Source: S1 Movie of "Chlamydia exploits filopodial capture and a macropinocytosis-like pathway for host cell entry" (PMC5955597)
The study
The authors infect cultured human cells with C. trachomatis elementary bodies (EBs, the infectious extracellular form, about 400 nm across) and use F-actin staining, inhibitors, fluorescent reporters and knockouts to ask which host uptake machinery takes part in entry.

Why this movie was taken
It is the live-imaging part of a test of phosphoinositide lipids during infection. Human retinal pigment epithelial (RPE1) cells were transfected with p40-PX-GFP (green), a reporter that binds the lipid PI3P, and infected 18 h later with C. trachomatis LGV2 EBs labelled with CellTracker CMTR (red). No inhibitor is mentioned. Single panel, two colours merged. Cells were kept at 37°C for 15 min before imaging. The caption gives a confocal z-stack every 10 s for 15 min, but the file has only 20 frames, so the true frame interval is unsure. No clock or scale bar is visible in the frames supplied.

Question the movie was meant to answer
How is the PI3P reporter distributed relative to the bacteria over time, and how do both behave?

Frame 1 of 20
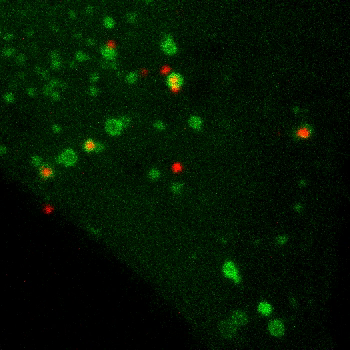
The cell is sorting newly taken-up cargo through compartments marked by PI3P, a lipid made mainly by the kinase Vps34 on the cytosolic face of early endosomes, where it recruits proteins that drive fusion and sorting. p40-PX-GFP binds this lipid, so its brightness reports accessible PI3P. From other work, EBs induce their own uptake, and the young vacuole then largely escapes the route to lysosomes. The movie asks whether that vacuole passes through a PI3P-positive stage, and whether it forms its own coat or meets existing endosomes.

After 15 min at 37°C, the EBs are already in different states. Most reporter-positive vesicles hold no visible EB, and the larger ones have a brighter rim, as expected for lipid on a limiting membrane; they are probably early endosomes or macropinosomes, perhaps enlarged by the probe. Several EBs sit within reporter signal: one or two share a single large vesicle, and three others have a close-fitting halo, suggesting that they are inside. Another EB abuts a vesicle. Others lack the reporter, including one at the cell margin, and may be still outside or in PI3P-poor vacuoles. Overlap in depth could mimic enclosure, so joint movement will be a better test.

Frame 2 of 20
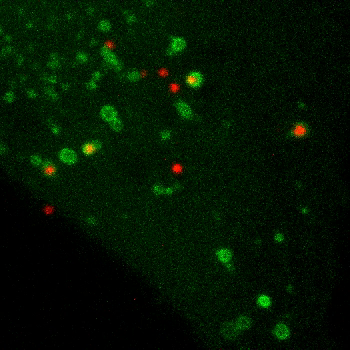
The cell is moving its PI3P compartments independently, and this motion separates an enclosed EB from a mere neighbour. The large vesicle beneath the EB cluster shifts by about its own width and carries one EB with it, so that EB is very probably inside. The second EB stays close to where it was and has no reporter signal. I suggested that two EBs might share this vesicle; only one clearly does, and the other was probably just overlapping it, although splitting of a shared compartment between frames cannot be excluded.

The three haloed EBs keep their reporter signal through small shifts, which supports PI3P-positive vacuoles around them. The EBs without reporter, including the one at the cell margin, barely move, as expected if they are still on the surface or in tethered, PI3P-poor vacuoles. Several EB-free vesicles move in different directions and some elongate, so this is not whole-cell drift; microtubule motors probably pull them.

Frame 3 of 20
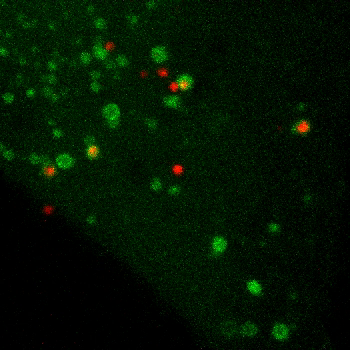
The PI3P-positive compartments keep moving while the bare EBs stay put, which sharpens the inside/outside distinction. The large vesicle carries its EB back beside the reporter-negative EB, which barely moves. The apparent sharing in frame 1 was therefore probably overlap. Within that vesicle the carried EB changes position, so it probably sits loosely in a roomy lumen, although vesicle rotation would look similar.

Adjacency elsewhere proves brief: the vesicle touching the faintest EB is gone from its side, leaving the EB behind. By contrast, the haloed EB nearest the two-lobed, EB-free compartment keeps its coat while a PI3P-positive lobe swings to its other side. That lobe may be an endosome docked on, or continuous with, the bacterial vacuole. The far haloed EB also moves with its reporter.

Several vesicles, including peripheral ones, shift toward the vesicle-rich region, possibly by dynein transport or cytoplasmic flow. A beaded chain becomes two separate vesicles, either by fission or by neighbours parting.

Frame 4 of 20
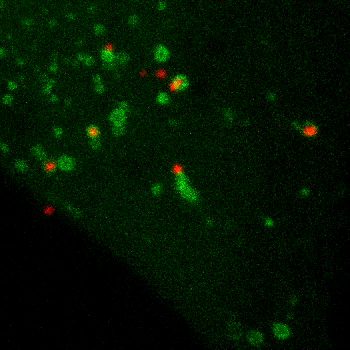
One bacterial vacuole is losing PI3P while the others keep theirs. The coat on the haloed EB nearest the margin has fallen all round to little more than half its frame 1 brightness, whereas EB-free vesicles and that EB's own dye have faded by less than a tenth, so bleaching or focus explains little of it. The haloed EB near the multilobed, EB-free compartment instead travels about two of its own widths with its coat intact, the strongest evidence so far for a motile, PI3P-positive vacuole. Its companion lobe barely moves, so the vacuole seems to have passed it; my suggestion of membrane continuity is weakened, though a loose tether remains possible.

PI3P-positive membrane also reaches the isolated, reporter-negative EB, which has not moved: an elongated compartment now abuts it. Two bright peripheral vesicles have left their previous positions, so one or both probably ran inward. The shape could be a tubule, vesicles in tandem, or one vesicle smeared during z-stack acquisition. The EB still lacks a coat, so this is contact, not yet fusion.

In the EB cluster, the large vesicle and its enclosed EB now overlap the stationary EB's edge, which remains partly outside the reporter signal, so sharing is still unproven.

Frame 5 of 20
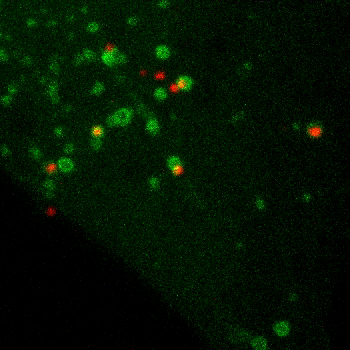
The PI3P-positive membrane that reached the isolated EB has moved past or over it, while the EB has hardly moved. In place of the elongated compartment, a compact round vesicle sits on the EB's opposite, inward side and overlaps part of it. A second vesicle with a faint trailing tail has appeared deeper in the cell, so the elongated shape was probably two inbound vesicles in tandem, although the newcomer could instead have split from the nearby multilobed compartment. The EB's outer half remains uncoated. The overlap could be early fusion with its vacuole, docking, or passage at another depth; joint movement would favour the first two.

In the EB cluster, the stationary EB now lies outside the large vesicle and only touches its rim, while the vesicle still holds its single EB. This further weakens shared occupancy.

The far haloed EB moves away from a small neighbouring vesicle but keeps its reporter signal. That vesicle looked joined to the coat in the previous frame, so it may have pinched off from the bacterial vacuole, although a brief contact would look the same. The more central haloed EB keeps both its coat and its adjoining faint lobe, consistent with a loose tether.

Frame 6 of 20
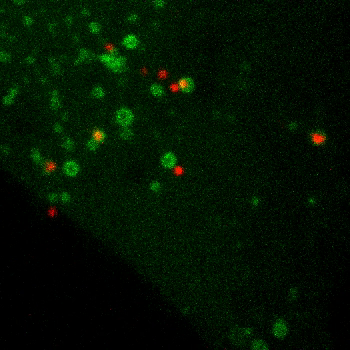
The PI3P-positive vesicle has let go of the isolated EB, so their contact did not become a lasting fusion. The vesicle pulls inward as an intact, rimmed sphere, while the EB barely moves and is left without visible reporter. That favours brief docking or passage at another depth, and shows that overlap alone does not mean PI3P was acquired.

By contrast, the central haloed EB shifts slightly with its coat, and its faint lobe stays attached while swinging around it, which strengthens the loose-tether idea. The far haloed EB also moves with its thin coat, still drawing away from its small neighbour. The haloed EB nearest the margin keeps a weak coat as the large vesicle beside it moves off, so that halo is not simply the neighbour's signal.

The multilobed compartment is now a round vesicle with a faint lobe on another side. The tailed vesicle has vanished nearby and may have docked there, but fusion is not shown. A large vesicle near the EB cluster has probably run inward by about two of its widths.

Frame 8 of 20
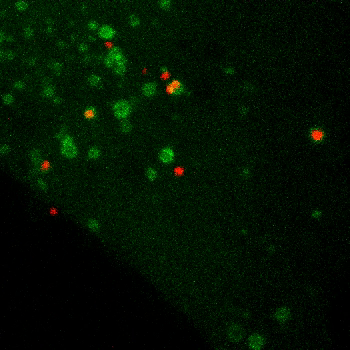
The cell carries the central haloed EB farther inward by roughly two EB widths, and its reporter coat travels intact while the companion lobe stays behind across a clear gap. I called that lobe tethered; it was a transient neighbour, or its tether has now broken. A self-contained PI3P-positive vacuole moved by microtubule motors is probable.

In the EB cluster, the large vesicle moves toward the formerly bare EB, and reporter signal now covers much of that EB as well as the enclosed one. This reopens the possibility of fusion or shared occupancy, but the isolated EB has shown how misleading overlap can be: its former partner is now clearly separate, and it remains bare. A third cluster EB has gained a small reporter spot beside it.

Near the margin, two EB-free vesicles converge into one elongated profile, suggesting docking or early fusion. The adjacent EB's coat is now down to well under half its frame 1 brightness, while its own dye and the EB-free vesicles still have more than four fifths of theirs. Net loss of accessible PI3P from this vacuole is therefore more likely than a focus change or bleaching.

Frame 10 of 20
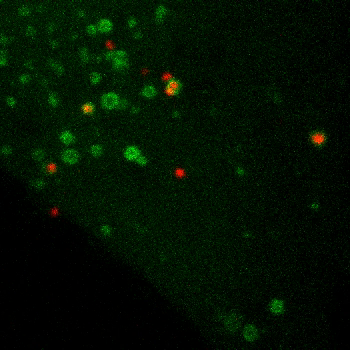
The cell's PI3P compartments are docking, travelling together and parting, without proven fusion. The isolated EB's former partner joins a smaller vesicle, and the pair runs inward by over two vesicle widths, the smaller one swinging to the trailing side. This suggests a tethered, motor-driven pair, while the EB stays put and uncoated. A large rimmed vesicle deeper in the cell picks up a small lobe similarly. The elongated profile near the margin splits into two round vesicles, so my early-fusion reading there was probably wrong.

In the cluster, the two EBs appear as one spot over the large vesicle, then separate again, both now largely within its outline. Shared occupancy is more plausible, but the lower EB remains near its old position and protrudes past the rim, so overlap is still possible. Their neighbour's reporter spot has gone: a brief contact.

The central and far haloed EBs shift with their coats. The marginal EB also moves, but its coat does not recover: it stays at well under half its starting brightness, while EB-free vesicles keep more than four fifths of theirs. Its vacuole has probably lost PI3P, perhaps by conversion to another phosphoinositide, dephosphorylation or removal of membrane; the reporter cannot tell which.

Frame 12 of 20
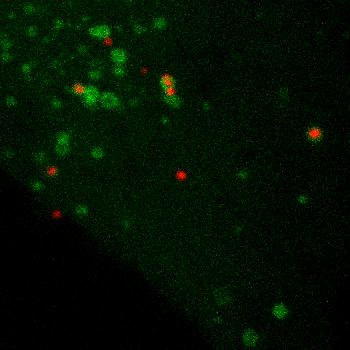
The cell delivers one PI3P-positive compartment to another. The isolated EB's former partner runs several vesicle widths inward with its smaller companion, probably driven by dynein, and the elongated vesicle now abutting the central haloed EB is most likely that pair. This EB has also moved inward by about two of its widths. Reporter over the EB itself dips on arrival, but the surrounding rim holds its brightness, so there is no sign of PI3P loss. The contact could precede fusion, but earlier contacts of this kind were brief.

In the cluster, the large vesicle shifts onto the formerly bare upper EB, apparently carrying its enclosed EB, while the lower EB stays put and emerges from its outline. My frame 10 leaning toward shared occupancy by the lower EB was therefore probably wrong. An EB-free vesicle has reached this EB's other side, so it now lies between two PI3P-positive compartments without a clear coat.

Near the margin, the two EB-free vesicles touch again, consistent with repeated docking. The far haloed EB keeps its coat; the isolated EB remains bare.

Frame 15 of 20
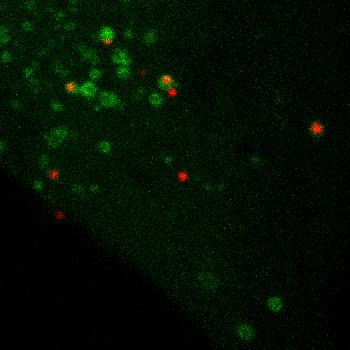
The cell keeps hauling small PI3P-positive vesicles inward, and the isolated EB does not intercept them. One approaches from the periphery, passes just beside this EB and runs on, while the EB stays put and bare; a second appears to follow. Such directed runs suggest dynein on microtubules, and proximity alone again transfers no visible PI3P.

In the cluster, the EB-free vesicle leaves the lower EB by about its own width. That EB remains uncoated, so this contact was also transient, while the upper EB signal stays within its vesicle.

Deep in the vesicle-rich region, an elongated vesicle rounds up and slides over the edge of a poorly coated, stationary EB. Docking or early fusion is possible, but so is overlap. The haloed EB beside two large vesicles instead draws slightly away with its coat; weak reporter signal still bridges the gap.

Near the margin, the two EB-free vesicles become one broad, dimmer profile, perhaps fusing, though they have separated before. The marginal EB's coat is down to about a quarter of its starting brightness, while EB-free vesicles keep about 70%, so its vacuole is now PI3P-poor but not quite bare.

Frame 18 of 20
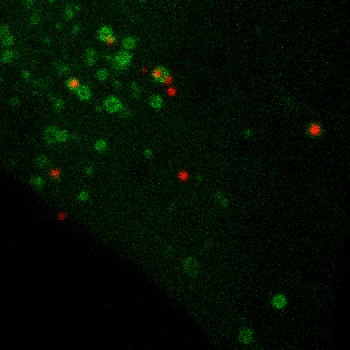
The cell continues to move its PI3P compartments around the bacteria, and in the EB cluster this pulls the overlapping signals apart. The large vesicle brushes over the lower EB in frame 16 and leaves it bare a frame later, then shifts inward by about half its width with its enclosed EB. The upper EB stays behind at its rim and separates from what had been one merged spot. This favours overlap over shared occupancy by the upper EB, though it still touches the rim.

Two EB-free neighbours in the vesicle-rich region become one larger body for three frames and may have fused, but they looked nearly joined in frame 14 and showed two parts again in frame 15, so stacking in depth is as likely. The pair near the margin separates into two lobes again, so my suggestion of fusion there was wrong.

The haloed EB beside the large vesicles keeps a clear coat as it touches one. Reporter covers most of the deep EB in frame 16, then slips back toward its edge: a longer contact without lasting enclosure. One small vesicle keeps moving inward past the bare, isolated EB, its presumed follower drifts outward, and another faint vesicle lies beside the EB without coating it.

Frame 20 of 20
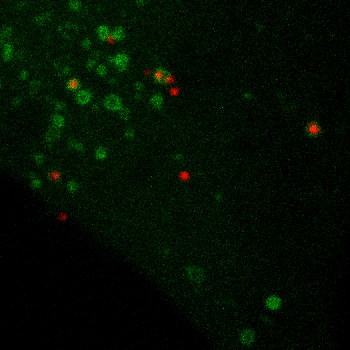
The cell keeps PI3P on some bacterial vacuoles while its endosomes keep brushing past other EBs without visibly coating them. The haloed EB in the vesicle-rich region retains its complete rim as the large vesicle beside it withdraws, so the coat belongs to its own vacuole. The far haloed EB also keeps its coat. The marginal EB does not recover: only a trace of its coat is left, much less than bleaching of the other compartments would leave.

The deep EB stays put and loses its overlap, then a second PI3P vesicle closes in on its other side. The prolonged contact was therefore probably docking or overlap, not fusion. A small vesicle passes the isolated EB, which remains bare, while another ahead apparently continues inward, probably by dynein. In the cluster, the upper EB still touches the large vesicle's rim, so shared occupancy remains unresolved.

The movie shows lasting PI3P coats on some EBs and probable loss of one, but no clear acquisition. It therefore cannot say whether Vps34 made that lipid on the vacuoles or earlier endosome fusion supplied it, nor whether the bare EBs are internalised.

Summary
RPE1 cells mark early endosomes and young macropinosomes with PI3P, a lipid made mainly by Vps34 that recruits fusion and sorting proteins. p40-PX-GFP reports where it is accessible. I use frame numbers because elapsed time is uncertain. The companion movie, captioned 49 s for 16 min, has about 100 frames, which fits 10 s; 49 s would fit the 20 frames here. The two intervals were probably exchanged, so this movie may cover about 16 min.

By frame 1, after 15 min at 37°C, four of ten visible EBs already had reporter around them: one in a roomy vesicle, three with close-fitting halos. The others lacked a clear coat. The central haloed EB moved inward by roughly seven apparent EB widths over frames 1–20, mostly before frame 12, and its coat dimmed only about as much as EB-free vesicles did through bleaching. The far haloed EB kept its coat but made little net progress. The marginal EB's coat fell to about half by frame 5 and to about a fifth by frame 20, while EB-free vesicles kept about two thirds of their brightness. Most bare EBs moved slowly; the one at the cell edge crept about two widths along it. EB-free vesicles ran inward, docked and parted, probably on microtubules. They touched or overlapped bare EBs in frames 4–5, 12 and 14–20 without leaving a lasting coat.

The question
Partly answered. PI3P reporter is concentrated on many EB-free vesicles and on a subset of EBs. Joint movement supports true enclosure: the large cluster vesicle carries one EB (frames 1–4, 18–20), and the central EB travels with its coat (frames 4, 8, 20). The far EB also stays coated throughout. The isolated EB remains bare despite contact in frames 4–5, so overlap alone is poor evidence of association.

One vacuole, the marginal one, probably loses PI3P, mainly over frames 1–7. Its loss exceeds bleaching, is seen all round the EB, and is much greater than the fading of the EB's own dye, which argues against focus. Coats therefore do not all last equally long. No coat is clearly gained, so the movie does not show how PI3P arrives, whether entry needs it, or whether bare EBs are inside. In the related C. pneumoniae, live imaging shows the vacuole PI3P-positive by the time the bacterium is fully internalised (PMC5560749).

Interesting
1. One EB sits off-centre in a roomy vesicle while others have tight coats (frames 1, 4, 20). This could reflect two uptake routes, or one vacuole type at different ages. Electron tomography of C. trachomatis entry found both enveloping macropinosomes and tightly zippered cups (PMC4336559). The difference is fairly clear; its cause is a guess. Test by adding fluid-phase dextran during infection and following single EBs from binding, with an outside-only EB stain.

2. The marginal vacuole loses PI3P while the central and far ones keep it. It might be older, or convert the lipid faster, for instance through PIKfyve or a 3-phosphatase. I am fairly confident of the loss, from one EB, and unsure of the reason. Test by following many EBs from binding with PI3P and PI(3,5)P2 reporters, with and without PIKfyve or Vps34 inhibition.

3. The central coated EB travels far inward, but the far coated EB does not, so PI3P may be insufficient for transport. In other cells, dynein drives most long inward runs of early endosomes (PMC3167862). I am confident of the motion and unsure of the reason. Test with labelled microtubules, nocodazole and dynein inhibition.

4. PI3P vesicles repeatedly contact bare EBs without lasting transfer. These EBs may be extracellular, in fusion-resistant vacuoles, or merely overlapped in depth. Test with outside-only staining, faster volumetric imaging, and Rab5 and plasma-membrane markers.

